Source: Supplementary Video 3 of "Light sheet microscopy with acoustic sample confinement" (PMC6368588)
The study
The authors build a light sheet fluorescence microscope whose sample chamber holds two facing ultrasound transducers. The standing sound wave holds living embryos and larvae in liquid without contact or agarose gel.

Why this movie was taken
It is one of several time-lapses of live amphioxus (Branchiostoma lanceolatum) embryos held in the trap, still inside the chorion (fertilization envelope). Embryos were stained with wheat germ agglutinin conjugated to Alexa Fluor 555, a membrane stain, shown here in greyscale. Single panel, no drug treatment. The text ties this movie to embryo age, up to mid-neurula just before hatching, but the stage is not labelled in the frames. Still images of this sample type were axial projections; whether this movie is one is not stated. The printed clock runs from 00:01 to 01:40 over 100 frames, one unit per frame; units are not given (minutes:seconds or hours:minutes). Scale bar 50 µm.

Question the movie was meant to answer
How do the embryo and its chorion behave over time while held in the acoustic trap, and does this depend on embryo age?

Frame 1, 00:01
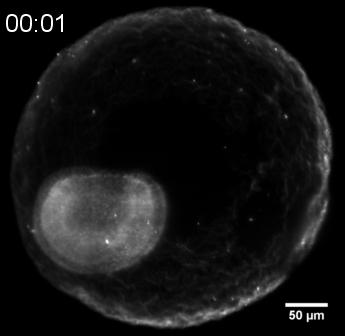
This is a live amphioxus embryo inside its chorion, the glycoprotein envelope raised from the egg at fertilization, with a wide fluid-filled perivitelline space between them. Wheat germ agglutinin binds N-acetylglucosamine and sialic acid sugars, so it marks both the embryo's cell surfaces and the fibrous, gently creased chorion.

The embryo, about 160 by 125 µm, sits off-centre against one side of an envelope roughly 390 µm wide, and appears free to shift inside it. Its dimmer outer rim is probably ectoderm. The brighter thick wall within is probably mesendoderm, folded around a dark archenteron. One side is flattened, with a thin line across the cavity. I read this as a cup-shaped gastrula with its blastopore on that side, although a flattening neural plate in an early neurula could look similar.

In amphioxus, ectodermal cells grow cilia after gastrulation, and their beating then turns the embryo inside the envelope. Hatching enzymes release it during neurulation, at the 4-5 somite stage [PMC8174843]. The sound field pushes on the whole package from outside, so the test is whether it can hold the chorion still while an embryo of this age moves or stays at rest within. The envelope is intact now, and a single frame cannot show whether the cilia are beating.

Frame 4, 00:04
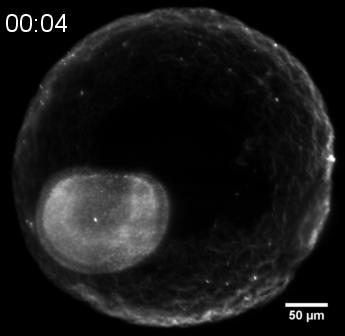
The chorion rolls while the embryo inside turns far more slowly. Stained specks on one face of the envelope all travel together by about 20-30 µm at a steady pace, including one that passes in front of the embryo. Specks near the opposite rim move the other way, as expected if the whole shell turns about an axis lying roughly in the image plane, by some 15° or about 5° per clock unit.

The embryo's outline keeps its place apart from a drift of 2-3 µm largely shared with the chorion. Within it, faint cell texture along the midline creeps toward the side nearest the envelope wall at roughly 0.7 µm per unit. I read this as a slow spin about the axis that runs through its flat side, probably some 0.6° per unit. Such a spin leaves the outline unchanged.

The sound field therefore holds the chorion in position without locking its rotation, and the perivitelline fluid lets shell and embryo turn at different speeds. The embryo probably rests against the envelope under its own weight or acoustic force. Acoustic torque or streaming could drive the roll; ciliary flow could drive both motions. I see no change in developmental stage.

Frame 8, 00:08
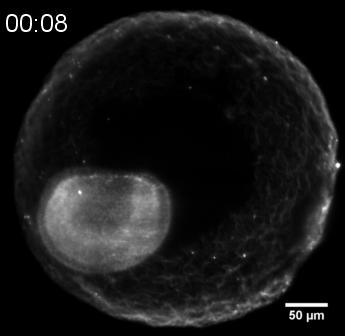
The chorion keeps rolling in the same direction at about the same rate, while the embryo holds its place and only creeps round inside it. Specks on the visible face have moved another 25-37 µm, which implies about 18° of turn at roughly 4.5° per clock unit, with no pause or reversal. The bright speck still lies over the embryo but is nearing its flattened side. A fainter one has crossed that edge into the open perivitelline space without being deflected, confirming that these marks belong to the envelope rather than to embryonic cells.

The embryo's own texture continues its slow midline drift of about 0.7 µm per unit, less than one tenth of the pace of the envelope over it. Its flattened side and thin line keep their orientation in outline, and its 2-3 µm shift is mostly shared with the chorion. Embryo and shell are therefore only loosely coupled; fluid probably lubricates the contact. Such steadiness suits a constant acoustic torque or streaming, but constant ciliary flow remains possible, as cilia are unresolved.

The shallow dent in the chorion persists, showing a pliable but still intact envelope. Nothing indicates stage progression or hatching.

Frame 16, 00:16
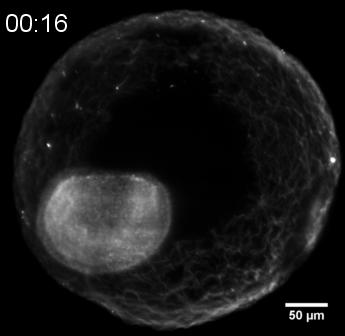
The chorion keeps turning the same way and has now rolled roughly 70° since the start, while the embryo has spun only about 10°. The bright speck that crossed the embryo has travelled about 65 µm and slid past its flattened side into open space. That is about 8 µm per clock unit, essentially the earlier pace. A second bright speck stayed near the rim and then moved inward, as expected for a mark rounding the shell's edge. The fibrous mesh near the dented side now opens to view, probably as creased envelope turns from edge-on to face-on. Specks fading toward the dark centre have probably left the imaged depth.

The embryo's midline texture is displaced by several micrometres toward the nearby envelope wall and hardly at all along its flank, while its flat side stays level. That pattern is a turn about the axis through the flat side rather than a tumble. The softer, slightly altered archenteron borders fit this turn better than development. Cilia spinning the embryo could also stir the fluid and push the shell, but drag from an externally driven shell could turn the embryo too. The chorion remains unhatched.

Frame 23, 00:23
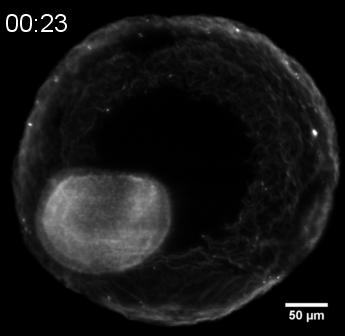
The chorion keeps rolling in the same direction and has turned roughly another 36°, slightly faster than before, for about 105° in total. A bright envelope speck leaving the rim speeds up from about 3 to 7 µm per clock unit. Another approaching the opposite side slows in mirror fashion, as expected for a steadily turning, fairly rigid shell seen in projection. Specks near the envelope margin beside the embryo barely move, so one pole of the rotation axis probably lies there. The embryo sits almost on that axis, where the shell's surface speed is low.

The embryo goes on spinning slowly about its own axis, which runs through the flat side and is tilted well away from the shell's axis. Its midline texture still drifts at about 0.7 µm per unit. Simple dragging by the shell would be expected to turn it about the shell's axis, so cilia or uneven contact may contribute.

The dent below the embryo has nearly smoothed out, and finer, aligned fibres replace open mesh nearby. This probably reflects a different part of an uneven envelope turning into profile, rather than weakening before hatching. I see no clear developmental change. The drive remains unresolved between acoustic and ciliary forces.

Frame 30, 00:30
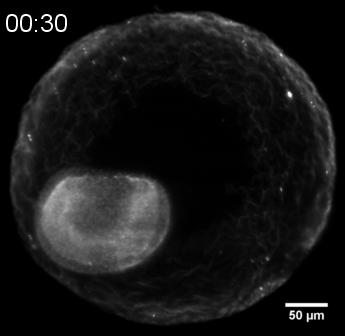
The chorion goes on rolling as one stiff shell in the same direction, and with about 35° more it has now turned some 140°, while the embryo has spun perhaps 15-18°. The brightest speck climbs steadily at 7-8 µm per clock unit. A nearby cluster drifts the opposite way, so the two pass each other on opposite faces of the shell. On the other side, the speck that was slowing at the rim has stopped and turned back, having rounded the edge. Specks nearer the shell's equator move faster, 10-11 µm per unit. This supports an axis with one pole beside the embryo and a rate of roughly 5° per unit.

The aligned fibres below the embryo have given way to looser mesh, which supports regional differences in the envelope rather than weakening. The embryo's archenteron looks more clearly outlined and less symmetrical, probably in part because its slow spin is bringing other tissue into view. Its flattened side keeps its level, and I see no stage change. Steady turning still fits a constant acoustic drive, but does not exclude cilia.

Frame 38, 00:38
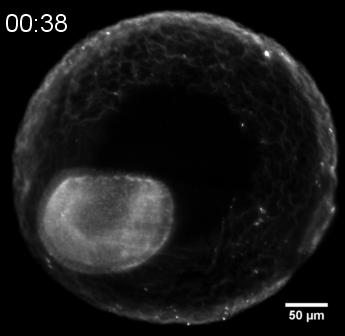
The chorion has rolled roughly another 39° in the same direction, bringing its total to about half a turn, while the embryo keeps up only its slow spin. Specks at different distances from the axis agree on a rate near 5° per clock unit. One near the shell's equator travels about 11 µm per unit, and the brightest slows from about 8 to 6 as it nears the rim. This is what a rigid, evenly turning sphere would show in projection.

A small speck also climbs about 65 µm across the embryo, matching the roll, so it belongs to overlying envelope rather than to a migrating cell. The embryo's own cells drift about ten times more slowly beneath it, at roughly 0.7 µm per unit along the midline. That contrast suggests that fluid separates this part of the shell from the embryo.

The embryo's flat side keeps its level, and its roughly 4 µm shift is partly shared with the chorion. An aligning acoustic torque on an uneven shell would be expected to repeat every half turn, and no stall has appeared in that range. Coarser mesh and new rim creases probably reflect other parts of an uneven envelope turning into view. I see no sign of hatching or stage change, and the source of torque remains unresolved.

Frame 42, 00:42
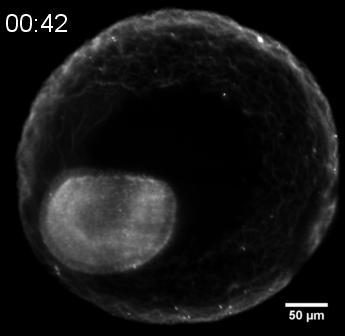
The chorion has rolled about another 18° in the same direction, reaching roughly 200°, while the embryo's outline keeps its orientation. A speck near the shell's equator moves about 10 µm per clock unit, one crossing the embryo about 7-8, and the brightest, nearing the rim, 4-5. Allowing for their positions, all three fit about 4.6° per unit, so the envelope still turns as one nearly rigid sphere. Two specks pass over the embryo's body and edge at full speed, while the embryo's own midline texture creeps along at well under 1 µm per unit, again suggesting a lubricating fluid layer there.

Next to the embryo's flattened side, coarse mesh rides toward the rim. A long strand at its border is followed by sparser envelope with only fine, lengthwise strands. Because strand and mesh move together, this is probably built-in patchiness of the chorion, not thinning before hatching.

The embryo's slightly softer archenteron outline probably reflects its slow spin or different overlying envelope; no stage change or cilia are evident, so the torque source stays open.

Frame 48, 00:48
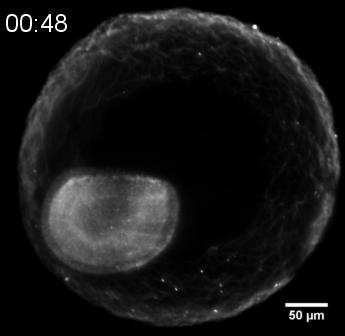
The chorion has rolled another 26° or so, at about 4.3° per clock unit, and is now well past half a turn at roughly 225°, while the embryo's slow spin has carried it only about 25-30°. Specks entering view below the embryo speed up from about 6 to 8 µm per unit as they leave the rim. Another near the middle of the shell moves about 9, while the brightest slows to 2-3 at the edge, as expected for one stiff shell.

An acoustic torque that aligns an uneven shell should slow or stop it at a preferred orientation, and that condition should recur within half a turn. I see only a slight slowing and no pause, so a steady drive, such as acoustic streaming or ciliary flow, now seems likelier.

The long strand and fine creases beside the embryo's flattened side are carried into the rim together, supporting built-in patchiness of the envelope. The embryo's flat side keeps its level, and its 2-3 µm shift is partly shared with the chorion. Its clearer outer layer and rounder-looking cavity may reflect the spin bringing new tissue into view rather than development.

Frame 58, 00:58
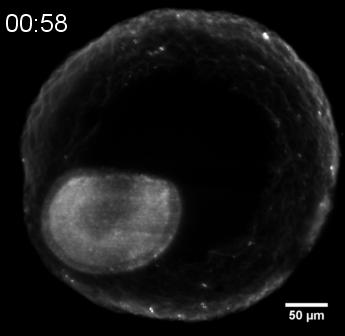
The chorion has rolled another 48° or so without a pause, to reach about 270°, three quarters of a turn. The brightest speck stalled at the rim, then slid back inward at 3-4 µm per clock unit, so it has crossed to the opposite face. A new speck cluster on the face it left climbs about 10 µm per unit. Two other specks rode over the embryo's lower edge at about 8, undeflected.

The embryo's own spin is quickening. Its midline texture now drifts at about 0.9-1 µm per unit, up from 0.7, in the same direction, while the flank barely moves and the flat side stays level. The shell passes all these orientations without stalling, which favours a steady drive over an aligning torque. That drive could be acoustic streaming or cilia, which remain unresolved.

The coarse mesh beside the embryo's flat side was carried into the rim, exposing sparser envelope and then the speck-rich patch. The slightly flattened outline near the embryo probably reflects this unevenness too. I see no sign of hatching or stage change.

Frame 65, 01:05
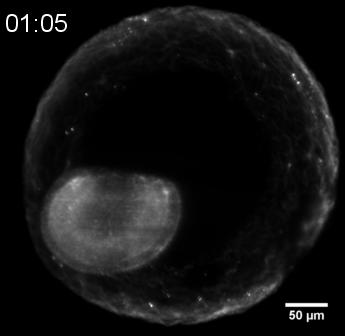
The chorion keeps rolling the same way and has sped up, and the embryo's own spin has sped up with it. A knot of mesh on the face opposite the brightest speck covers about 100 µm at some 14 µm per clock unit, and a small pair of specks passing the embryo's flat side moves about as fast. Earlier marks peaked at 10-11. This suggests roughly 6.5° per unit, or about 46° more and some 320° in total. The brightest speck, now resolved as two, accelerates away from the rim, while the speck cluster on the other face slows and stalls there.

Over the same interval the embryo's midline texture drifts at about 1.5 µm per unit, roughly twice its usual pace. Two bodies turning about different axes at different speeds but quickening together must share a cause or be coupled through the fluid. A change in ciliary beating, in the sound field or in streaming could do this, as could a longer gap between frames.

The archenteron looks wider toward the flat side, between two brighter shoulders. The spin is probably turning a different profile of the cup into view, perhaps with a blastopore lip at each shoulder. The ragged rim opposite shows no clear rupture.

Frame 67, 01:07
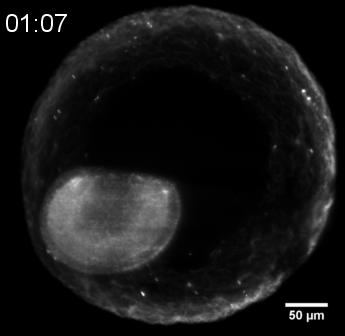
The chorion keeps rolling in the same direction at the faster pace seen just before, adding roughly 13° for about 330° in total. Specks near its equator cover 26-28 µm, or 13-14 µm per clock unit, and the bright double speck on the opposite face moves about 11 the other way. Several separate marks agree, so the speed-up is not confined to one region of the shell.

The embryo's faster spin also persists, with midline texture still drifting at more than 1 µm per unit. Specks beside the embryo's contact with the envelope move only about 5 µm per unit, which fits a position near the pole of the shell's axis. The envelope there is slow but not still, and it slides past an embryo that turns several times more slowly and about a different axis. A lubricating fluid film remains likely. The whole chorion also shifts about 2 µm sideways while the embryo moves about 1 µm, another sign of loose coupling.

The rim creases move with the roll, and the shell keeps its round form, so I see no hatching. The bright shoulders persist.

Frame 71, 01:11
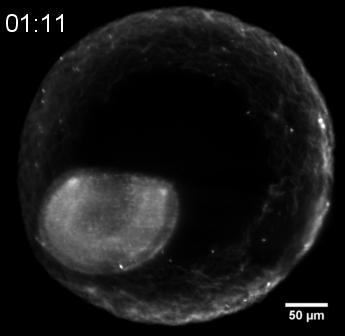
The chorion's faster roll continues but begins to ease, adding about 23° and bringing it close to one full turn. Specks well inside the rim travel 12-13 µm per clock unit, or nearly 6° of turn after allowing for their position on the sphere. The arrangement of specks over and below the embryo is coming to resemble the one at the start, as expected when the same face of the shell returns.

The embryo's spin eases over the same interval, after a peak of about 1.5 µm per unit at its midline. It has probably turned some 50° by now, so the shell has gone round about seven times faster. Specks beside the embryo's contact still move about 5 µm per unit and the double speck near the opposite rim about 9-10 the other way, as expected for marks at different distances from one axis with a pole beside the embryo. A brighter speck rides onto the embryo's lower edge undeflected, again suggesting a fluid film.

A kinked strand emerges between coarse mesh and sparse envelope and moves with nearby specks, so it is probably a built-in fibre rather than a tear. The bright shoulders remain, with no sign of hatching. The torque source remains unresolved.

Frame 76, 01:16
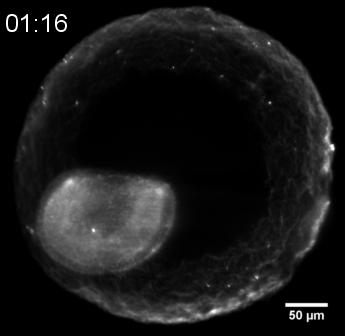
The chorion rolls on in the same direction, adding about 22° and completing its first full turn after about 72 clock units. Two specks far apart on one face each travel about 54 µm, almost 11 µm per clock unit. Allowing for their positions, that is about 4.5° per unit, so the faster roll has eased to its earlier pace. The embryo's spin has slowed too, back to roughly 0.8 µm per unit at its midline, which strengthens the link between the two motions.

One of those specks crosses from the embryo's lower edge to its archenteron in even steps, without catching. It is envelope in projection, not an embryonic cell, and fluid probably still separates the two. The embryo's 3 µm sideways shift is partly shared with the chorion.

The rim opposite the embryo looks notched beside a bright segment. The notch and a second dark gap lie level with the embryo's two edges, as they have since the start, while envelope specks keep rounding the rim. They are probably where the embryo bends or blocks the light sheet, not weak spots in the envelope. I see no clear change of stage.

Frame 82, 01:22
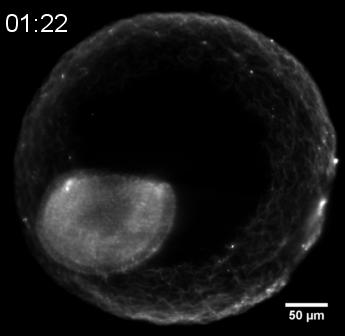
The chorion continues to roll in the same direction near its early pace, adding about 26° for roughly 400° in total. One envelope speck crosses the embryo in even steps of about 10 µm per clock unit, and another, entering from the lower rim, covers about 8. Allowing for their positions, both fit about 4.3° per unit, so the earlier speed-up was temporary. The shell is now retracing orientations it passed early in its first turn, at almost the same pace. That would fit a drive or drag that varies with the orientation of the uneven shell, without identifying its source.

The embryo continues its slow spin at about 0.8 µm per unit along the midline while its flat side stays nearly level. The speck passes undeflected to that side, consistent with a lubricating fluid film. The brighter shoulder there is partly this overlapping speck. The archenteron shows no clear stage change.

The bright rim segment opposite the embryo stays in place between its two dark gaps while envelope, including one speck, moves through it. It is therefore a zone lit differently behind the embryo rather than a fold, and I see no sign of hatching.

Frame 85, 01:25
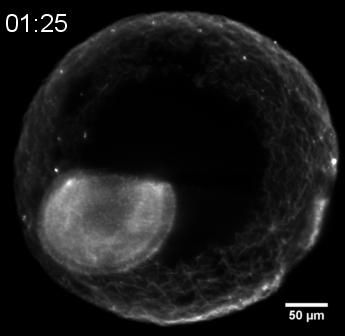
The chorion keeps rolling in the same direction at its early pace, adding about 13° for roughly 415° in total. Specks on opposite sides of the shell's equator move 9-10 µm per clock unit, both fitting about 4.4° per unit after allowing for position, so the envelope still turns as one nearly rigid sphere. A mark beside the embryo's contact barely moves, consistent with a pole nearby. One bright speck vanishes near the shell's middle, probably by leaving the imaged depth.

The speck over the embryo slides off its shoulder into perivitelline space at about 8 µm per unit. The shoulder stays bright without it, so the embryo's own tissue contributes, perhaps as a blastopore lip brought into profile by the slow spin. The spin itself continues at well under 1 µm per unit along the midline. The archenteron looks clearer between its shoulders, but no staging change is evident.

The indentation in the opposite rim stays level with the embryo's edge as coarse mesh and creases pass through it. It is probably an optical effect of the embryo on the light sheet, and gives no evidence of rupture or hatching.

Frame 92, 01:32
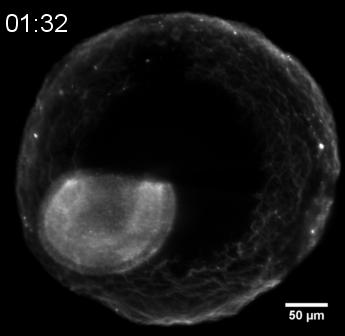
The chorion has rolled about another 35° in the same direction, bringing the total to roughly 450°, or one and a quarter turns. The embryo has barely shifted, and its slow spin has eased to about 0.5 µm per clock unit along the midline. Specks well inside the rim move 10-11 µm per unit, or about 5° after allowing for position. One nearing the rim beyond the embryo's flat side slows from about 8 to 6, while the bright one leaving the opposite rim quickens from about 1 to 5, as expected for one stiff shell.

A shallow dent has reappeared in the envelope below the embryo. The same specks and mesh surround it as one turn earlier, so it is a built-in deformation of the shell carried round and back.

The bright rim segment opposite the embryo becomes mottled as coarse mesh and a speck pass through it, while its neighbouring notch stays in place. Both remain level with the embryo, so they probably come from the embryo's effect on the light sheet rather than from a fold, groove or dent. Neither they nor the embryo's cup form, now with two bright shoulders, indicate hatching or stage progression.

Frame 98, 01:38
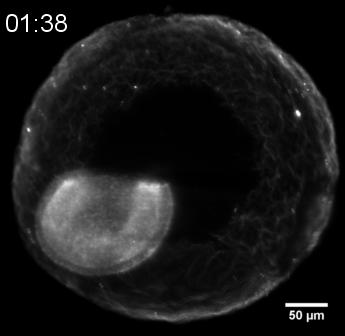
The chorion keeps rolling in the same direction and speeds up somewhat, adding about 33° for roughly 480° in total, while the embryo's slow spin continues and its flat side stays nearly level. The brightest speck quickens from about 6 to 9-10 µm per clock unit as it leaves the rim, and a row of specks farther in covers 12-15. Allowing for position, that is roughly 5.5° per unit.

The landmarks repeat those of one turn earlier. As around 0:23-0:30, a bright speck leaves one rim while another stalls opposite, and below the embryo the dent flattens as fine aligned fibres replace coarse mesh. One turn takes about 72 units. The pace over this path matched the previous turn until the last few units, when the brightest speck covers 8.5-9.5 µm per unit against 7-8 before. Orientation alone therefore does not set the speed; the drive probably varies over time.

The notch and pale patch level with the embryo stay put as mesh streams past, consistent with the embryo's effect on the light sheet. The embryo's 3 µm shift is partly shared with the chorion, and its cup form shows no stage change.

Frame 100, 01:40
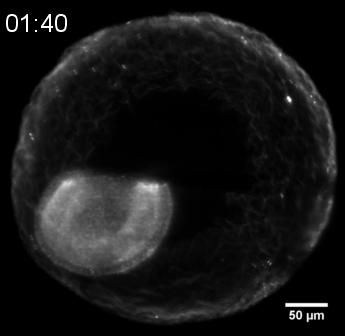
The chorion rolls on to the end at its recent faster pace, adding about 11° for nearly 1.4 turns in all. The brightest speck covers nearly 10 µm per clock unit and the best-placed speck of the row about 14; allowing for position, both give about 5.4° per unit. The same speck covered only about 8 µm per unit on this path one turn earlier. The speck stalled at the opposite rim has turned back inward, having rounded the edge, so the envelope still behaves as one stiff shell.

The notch that mesh streams past lies level with the embryo's flat side, where mesh also ends along a straight line, and a second gap lies level with the embryo's far edge. Both are probably optical effects of a light sheet that crosses the embryo first.

Overall, the trap holds the chorion's position but not its rotation. The embryo also turns, about the axis through its flat side, but covers only about 60° while the shell makes nearly 1.4 turns. I see no hatching or passage beyond a gastrula-like form. The drive remains unidentified, and one embryo cannot test dependence on age.

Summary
An amphioxus embryo lies off-centre inside its fluid-filled chorion while the acoustic trap holds the whole package in liquid. From 00:01 the chorion rolls as one nearly rigid shell, always in the same direction, about an axis with one pole beside the embryo. Its speck and mesh pattern returns after about 72 clock units, so it averages 5° per unit and makes nearly 1.4 turns by 01:40. The embryo also turns, but much more slowly and about a different axis, the one through its flat side. Its midline texture drifts at about 0.7 µm per unit, which adds up to roughly 60°, while its outline stays nearly level. Between about 00:58 and 01:11 shell and embryo speed up together, the shell to about 6.5° per unit and the embryo to about twice its usual pace; both then slow again. The shell quickens modestly once more in the last few units. Envelope specks slide across the embryo undeflected, so a fluid film probably lies between them. The embryo keeps a gastrula-like cup form, although its flat side gains two bright shoulders. The envelope stays closed, and I see no hatching.

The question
The movie answers this partly. It shows clearly that the trap holds the chorion within about 10 µm but does not stop its rotation (00:01 through 01:40; best shown by the matching patterns of 00:20-00:25 and 01:32-01:37). The embryo drifts up to 14 µm, mostly back again, and spins slowly throughout. Dependence on age cannot be read from this one embryo, whose stage is not labelled. The authors' caption says that rotation speed increased with age. Their companion movie of mid-gastrula embryos fits that, since those chorions and embryos barely turn over 100 frames, but the frame intervals are not given. Amphioxus embryos are known to rotate inside the envelope once ectodermal cilia form after gastrulation [PMC8174843]. Cilia are not resolved here and there is no sound-off control, so the source of the rotation remains unknown.

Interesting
1. Shell and embryo turn about different axes at about an eight-fold difference in speed, yet speed up and slow down together. This suggests a shared cause or fluid coupling: cilia turning the embryo and stirring the fluid, or a sound-driven shell dragging the embryo. An uneven frame interval could mimic the joint change. Tracer beads in the perivitelline fluid, with sound amplitude and cilia varied separately, would tell.

2. Ciliary drive deserves at least as much weight as streaming. The near-still mid-gastrula chorions were also trapped, and in another of the authors' movies neighbouring chorions in one trap turn in opposite directions, which a single shared flow would not easily do, although local vortices or contact between shells could. An embryo held off-centre by weight or sound force could push the shell round. Comparing pre-ciliary, cilia-inhibited and empty chorions would test this.

3. The embryo's flat side changes from a thin line at 00:29 to two bright, angular shoulders at 01:40, at matched shell orientation. Overlying envelope is therefore an unlikely cause. The embryo has turned some 45° in between, so a new profile of the cup is the simplest explanation, although blastopore-lip remodelling is not excluded. Volumetric imaging with labelled nuclei would separate them.

4. The chorion has regional differences in fibre texture and a shallow dent, and they return after one turn, so they are built in. They might reflect uneven assembly or stain-binding sugars; following hatching would show whether sparse regions open first. By contrast, the notches in the rim opposite the embryo never move and lie level with its edges, so they are probably made by the embryo's effect on the light sheet.

